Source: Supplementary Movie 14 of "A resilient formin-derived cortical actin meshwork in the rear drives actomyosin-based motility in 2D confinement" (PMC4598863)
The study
The authors study formin A (ForA), a member of a family of actin assembly proteins, in Dictyostelium discoideum amoebae. They compare wild-type cells with cells in which the forA gene is disrupted, moving freely on glass or squeezed between glass and a thin sheet of agar (2D confinement).

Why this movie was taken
It accompanies two movies of cells expressing GFP-tagged myosin II heavy chain under agar, and displays the cell outlines used for measurement. Left panel: wild type (WT); right panel: forA-. Growth-phase cells are shown in grey-scale transmitted light (the paper calls it pseudo-phase contrast); no GFP signal is displayed here. White line: cell outline; cyan dot: cell centroid. The small "0" beside each cell is not explained in the paper, probably a label from the tracking software. Clock in min:s, 00:00 to 03:30 over 22 frames, so about 10 s apart. Scale bar 10 µm.

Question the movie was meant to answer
How do the outline and the centroid of each cell change over time under agar, and do the two genotypes differ?

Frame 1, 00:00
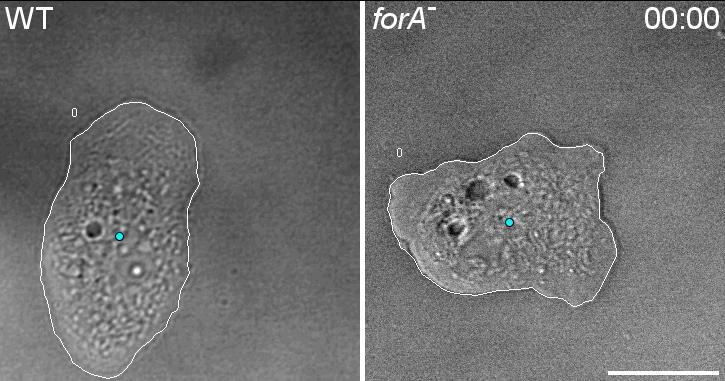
Two growth-phase Dictyostelium amoebae are squeezed flat between glass and agar, each about 20-25 µm long, and must push and contract against that load to move. From other work, Arp2/3-driven branched actin pushes out pseudopods, pressure can lift the membrane off the cortex as blebs, and myosin II pulls on cortical actin at the rear and sides, retracting the tail and resisting stray protrusions. Formins build unbranched filaments of the kind myosin can pull on. Removing ForA therefore tests whether its filaments help the confined cell hold one shape and one direction, which the outline and centroid will report.

At the start, the wild-type cell is an elongated oval with a mostly smooth margin, as expected if one axis dominates and its flanks are held in. Granular cytoplasm fills most of it, thinning to finer texture toward one end, possibly an organelle-poor front; the companion movie of this same cell shows GFP-myosin II as a single crescent along the opposite end, as expected for a contractile rear. The forA- cell is more angular: two lobes flank a notch at one end, another bulge rises from its side, and a broad clear rim borders the opposite end. In its companion movie that rim lies between two myosin layers, one at the edge of the granular cytoplasm and one under the membrane, up to about 3 µm apart. The rim is therefore probably a rear bleb under repair rather than an actin-rich front. The mutant's large vacuoles, probably endocytic or contractile, cluster toward it. One frame shows no movement and cannot establish a genotype effect.

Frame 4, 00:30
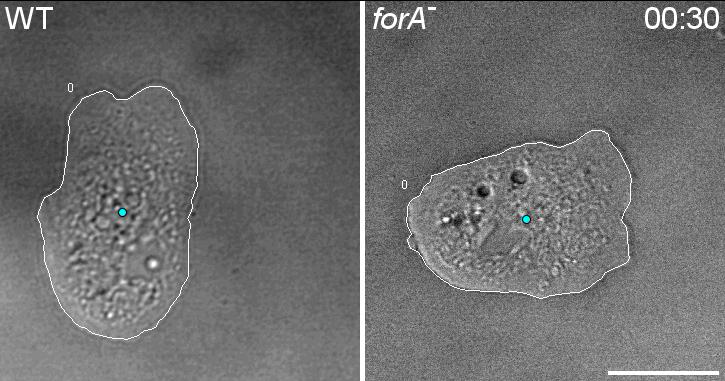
Both cells are polarised and migrating, so loss of ForA has not abolished directed movement here. The wild-type cell advances toward its organelle-poor end, confirming that as the front. Its rear retracts about 3.5 µm while the front gains about 1.5 µm, so the body shortens and the centroid moves roughly 2 µm. Probably myosin-driven contraction pulls in the tail while actin pushes the front, which splits into two lobes around a shallow notch.

The forA- centroid moves about 1.5 µm toward the notched end. The notch shallows as that front spreads by up to almost 3 µm, the flank bulge flattens, and the vacuole-rich end pulls in by about 2 µm. Its clear rim is therefore at the rear. In the companion movie of this cell the two myosin layers across that rim close up into one thick band by 00:30, so the earlier bleb is being taken back under a rebuilt cortex. One small bump persists there, perhaps a retraction remnant.

One vacuole vanishes in the wild-type cell; in the mutant, one disappears and another shrinks. This fits contractile vacuoles expelling water in both genotypes, though movement out of focus is possible.

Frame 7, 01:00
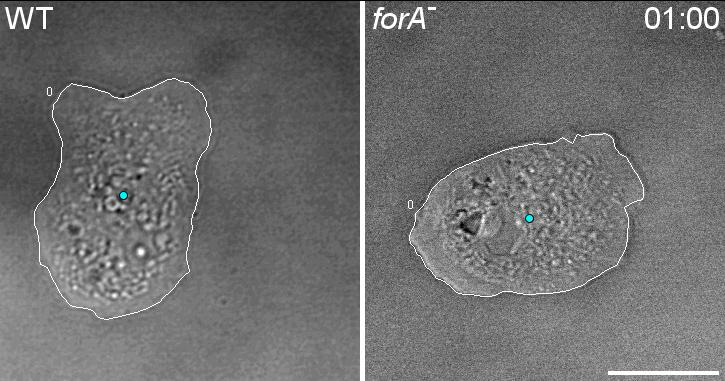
The wild-type cell keeps one axis while its front divides: two lobes advance about 0.7 µm and spread apart sideways by about 2 µm each around a notch that hardly moves, probably two competing actin-driven pseudopods. The rear pulls in almost 2 µm, carrying the centroid about 1.5 µm forward, so retraction still keeps pace with protrusion.

The forA- cell stays polarised but its centroid gains only about 0.3 µm, because its rear gives way. By 00:40 the membrane there has swelled outward by only about 0.7 µm, yet a clear crescent 2-3 µm wide separates it from an arc bounding the granular cytoplasm, so that arc must also have moved inward. In the companion movie of this cell, GFP-myosin II sits on the arc while the crescent holds only a faint signal: the membrane has left a cortex that keeps contracting, which is a bleb. Myosin fills the crescent and lines the membrane by 00:50 and forms one band again by 01:00, as the tip retracts and the arc fades from view; the cell has rebuilt its rear cortex within about 20 s. A steep-sided lobe then pushes about 1 µm from one side of the front.

Two mutant vacuoles vanish at different times while another enlarges near the rear, supporting contractile vacuole cycling.

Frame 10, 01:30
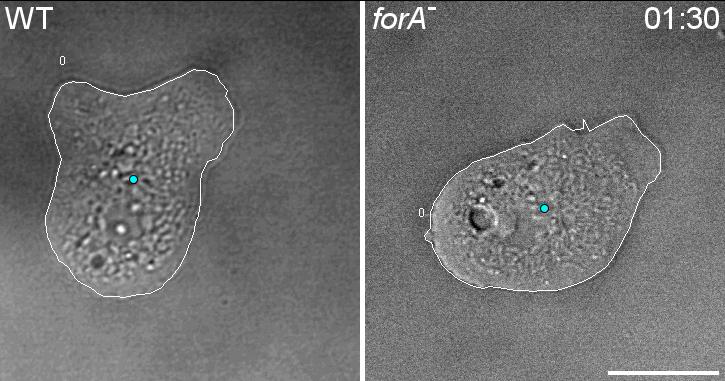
Both cells are turning toward one side of the front as one protrusion outgrows the rest. In the wild type, one lobe widens sideways by about 2 µm while its rival barely gains, suggesting that one of the competing pseudopods is winning. The rear withdraws another 2 µm and becomes smoothly rounded, probably through myosin-driven contraction, and the centroid moves about 1.7 µm.

The forA- cell recovers from its stall and its centroid moves about 1.6 µm, so slow movement is not a constant feature of the mutant. Its steep front lobe broadens and advances by up to almost 3 µm, while the opposite side of the front gains nothing lasting. Next to this lobe, a clear flank bump rises by 01:10, peaks at 01:20 and by 01:30 has sunk by about 0.6 µm and merged into the widening front, perhaps a small bleb or failed pseudopod.

The mutant rear now retracts without swelling again. Its margin withdraws around a persistent narrow nub, favouring a retraction remnant over a bleb. The vacuole near it changes from angular to round and swells, consistent with water filling.

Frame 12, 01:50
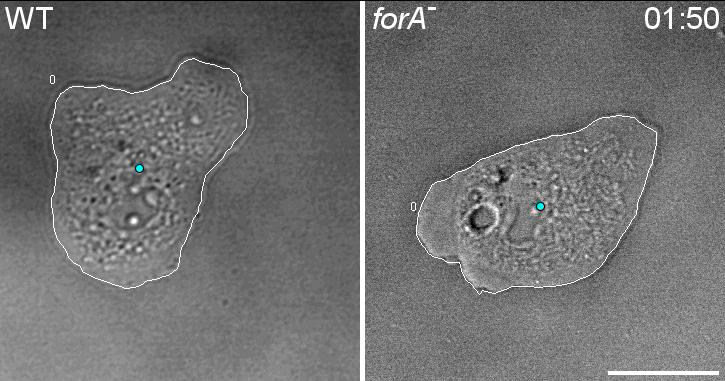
The forA- rear now gives way twice after its steadier retraction. By 01:40 a clear bulge about 1 µm high lifts from the rear flank. By 01:50 the first bulge is already drawing in, while a second, larger one swells about 1.5 µm backward at the tail, engulfing the nub and leaving a notch between the two. Both expand suddenly and free of organelles. In the companion movie of this cell, GFP-myosin II stays behind each bulge as a bright arc at the edge of the granular cytoplasm, up to about 3.5 µm from the membrane at the tail. These are therefore blebs, formed where pressure parts the membrane from a cortex that keeps contracting, or where that cortex tears. The front lobe meanwhile stalls and draws back by up to 1 µm, and the centroid slips about 0.4 µm rearward, perhaps because pressure escapes at the tail.

The wild-type rear withdraws about 1 µm without blebbing. The winning front lobe extends at least 1 µm and fills with granules while its rival recedes slightly, and the centroid moves 1.1 µm. A vacuole near its rear disappears by 01:40, possibly through contractile vacuole discharge.

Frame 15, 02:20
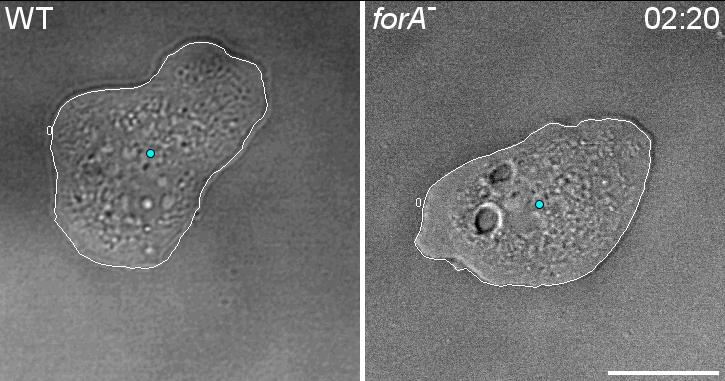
The wild-type cell has now committed to one pseudopod, while the forA- cell spends this half minute going almost nowhere. In the wild type, the winning lobe advances 1.5-2 µm, with granular cytoplasm filling it. Its rival stalls and its corner rounds off. The companion movie of this cell shows GFP-myosin II spreading onto that corner from about 02:10, while the winning lobe stays free of it. The losing lobe thus appears to be converted into restrained flank, after the other has already taken the lead. The rear withdraws about 1.8 µm without blebbing and the centroid moves 1.7 µm, keeping protrusion and retraction coupled.

The forA- centroid shifts only about 0.2 µm. Its tail draws in slightly by 02:00, swells out by about 1.2 µm at 02:10, then partly recedes. In the companion movie the membrane again parts from the myosin arc at 02:10, by about 3 µm, while myosin is still repairing the last bleb, so one failure follows another at nearly the same place. The front lobe withdraws by up to 0.8 µm and gains a thin myosin line at its tip, so this front has itself switched toward retraction. By 02:20 a new bump rises on the flank beside it. Both a leaking tail and a failing front therefore probably contribute to the stall.

A collapsed mutant vacuole also refills, supporting contractile vacuole cycling.

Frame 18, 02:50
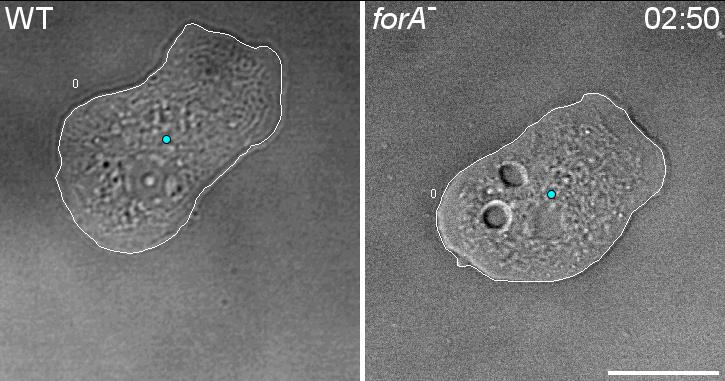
Both cells now pair rear contraction with frontal protrusion, so the forA- rear instability is intermittent rather than a permanent failure. The mutant tail withdraws about 2 µm, fastest in the first 10 s, rounds up and does not bleb again. Its centroid recovers to about 1.4 µm of movement, so myosin can probably still contract this rear when its cortex holds. A tiny nub stays fixed over the glass while the margin around it draws in, favouring a local adhesion or retraction remnant. At the front, the flank bump merges into a broad advance of 2-3 µm, shifting the leading edge sideways. Its margin is clear of granules at 02:40 and granules partly fill it by 02:50; actin and pressure could both contribute.

The wild-type rear retracts 1-1.5 µm and stays smooth, while its front advances and widens between two corners. The centroid moves about 1.9 µm, so the committed pseudopod may be starting to split without losing the cell's direction.

The smaller mutant vacuole swells and rounds, consistent with continued refilling.

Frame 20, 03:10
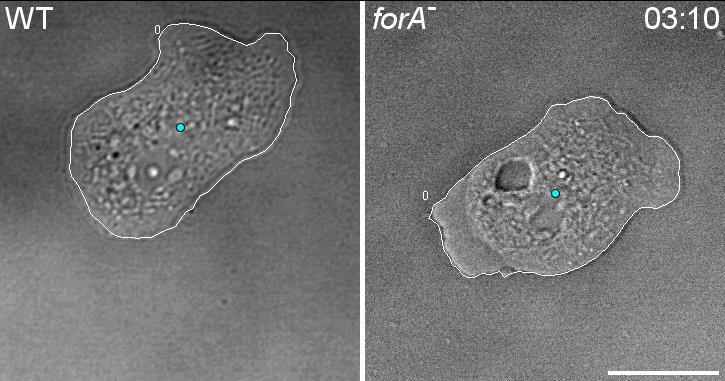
The forA- rear gives way again, cancelling its brief recovery. It withdraws about 0.5 µm by 03:00, then within 10 s swells about 1 µm outward, engulfing the old nub. The clear, organelle-free crescent is about 3 µm wide, more than the membrane advanced, so the arc bounding the granular cytoplasm must also have moved inward. The companion movie of this cell shows GFP-myosin II on that arc and little under the swollen membrane, so this is a large bleb in which the old cortex detaches or tears and keeps contracting while fluid fills the gap. It argues for weak cortical integrity rather than absent contraction, though actin itself is not imaged in either movie. One front lobe still gains about 1.5 µm, yet the centroid moves only about 0.4 µm, all of it before the rear fails.

The wild-type front does split: one corner advances about 1.5 µm, while the other spreads sideways by a similar distance without gaining forward ground, around a nearly fixed notch. Its rear withdraws about 1.5 µm without blebbing, and the centroid moves about 1.7 µm.

One mutant vacuole shrinks and vanishes while its neighbour enlarges, suggesting discharge or fusion.

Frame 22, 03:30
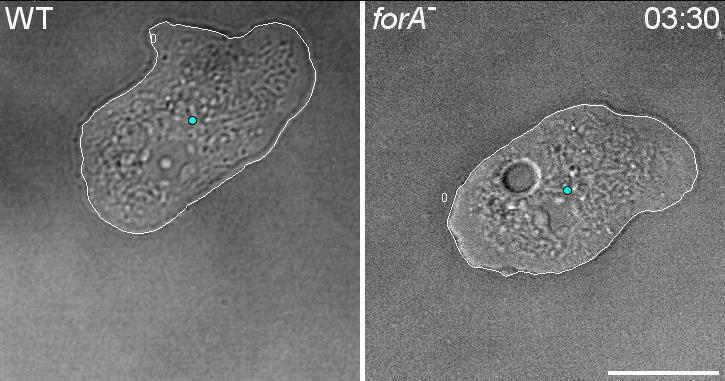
The forA- cell repairs its rear again and ends the movie migrating. The arc left by the last bleb is no longer clear in transmitted light by 03:20, but the companion movie of this cell still shows two GFP-myosin II layers then, one on the old arc and a new one under the membrane. They largely close up by 03:30, so the new cortex forms before the old one is gone. The tail tip draws in by about 1.7 µm at a steady pace, narrowing the clear crescent with no further bleb. One front lobe gains about 1.6 µm and broadens while the other front corner draws back by almost 1 µm, and the centroid moves about 1.1 µm. Its large vacuole rounds up without clearly growing, perhaps as it fills or as local squeezing eases.

The wild-type centroid moves about 1.3 µm, mostly in the last 10 s, when the rear retraction and the leading lobe speed up together. That lobe advances about 1.7 µm; the rival corner spreads about 1 µm sideways to a point, so their competition is unresolved.

Across these two cells, both genotypes polarise and retract, but only forA- shows repeated rear blebs, which accompany stalls of its centroid. This supports ForA helping rear cortex withstand contraction under load, though one cell per genotype cannot prove it.

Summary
Each confined amoeba moves by coupling frontal protrusion, probably driven by actin and pressure, to rear contraction, probably driven by myosin II. The cortex has to transmit that contraction without giving way. The wild-type cell kept this coupling throughout. Its tail withdrew almost continuously without visible blebbing and rounded up, while its front split into two lobes (00:30-01:00), favoured one (01:30-02:20), then split again (03:10), turning the cell. Its centroid travelled about 12 µm net.

The forA- cell also polarised, protruded and retracted, but its rear repeatedly swelled outward as clear, organelle-free bulges (00:40, 01:40-01:50, 02:10 and 03:10), and probably began the movie repairing an earlier one. The companion movies follow these same two cells with GFP-myosin II. In forA-, the myosin arc stays at the edge of the granular cytoplasm, 2-3.5 µm behind the swollen membrane, and can move inward as the membrane moves out. The bulges are therefore blebs, in which membrane leaves a still-contracting cortex or that cortex tears; myosin then gathers under the new membrane within about 10-20 s. In the wild type, myosin remains one crescent under the rear membrane. The mutant centroid slowed or slipped back around these episodes, although its front also withdrew during some of them. Between failures the rear recovered and retracted (01:30, 02:50, 03:30), so contraction persisted. Its net centroid movement was about 6 µm.

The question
The movie answers this partly. It clearly shows how these two cells differ. The wild-type outline changes mainly through front splitting and steady rear retraction, and its centroid advances about 1-2 µm between the frames described in the notes. The forA- outline also changes at the rear, and its centroid alternates between advances of about 1-1.6 µm and near-stalls. The clearest frames are 01:50, with a bulging mutant tail beside a contracted wild-type tail, 02:20 (stall) and 03:10 (renewed swelling); 02:50 and 03:30 show recovery. The pattern fits ForA supporting rear cortical integrity. The study's other movies point the same way: active ForA gathers in the trailing edge, and suction at 1250 Pa draws a forA- cell into the pipette while a wild-type cell holds. Still, one cell per genotype here cannot establish a genotype difference. This movie itself shows no cytoskeletal label, and actin is not shown in the companion movies either.

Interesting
First, the wild-type cell turns by roughly 45-50° as its split front favours one lobe, so pseudopod competition may steer it. In the companion movie, myosin spreads onto the losing lobe only from about 02:10, after the other lobe has taken the lead (01:30), so myosin probably consolidates the choice rather than making it. I am moderately confident. Imaging Arp2/3 and active Ras in many cells would test what chooses the winner.

Second, small nubs on the mutant rear stay almost fixed while the margin withdraws around them, one near the tail tip before 01:50 and another left at the notch between two blebs afterwards; later swellings engulf both. A local adhesion could load the cortex and favour tearing there, or they may be only retraction remnants. Confidence is low. Interference reflection with an adhesion marker such as paxillin, on substrates of different adhesiveness, would distinguish these.

Third, large vacuoles in the mutant's rear half vanish, refill and persist; one is over 3 µm wide at 03:30. Contractile vacuoles are reported to localise to the rear of migrating Dictyostelium (PMC9344532), so their position is not itself a mutant feature. Slow discharge or fusion is possible, but a link to ForA is speculative. GFP-dajumin imaging, osmotic shifts and ForA rescue would identify the vacuoles and test whether they affect blebbing.

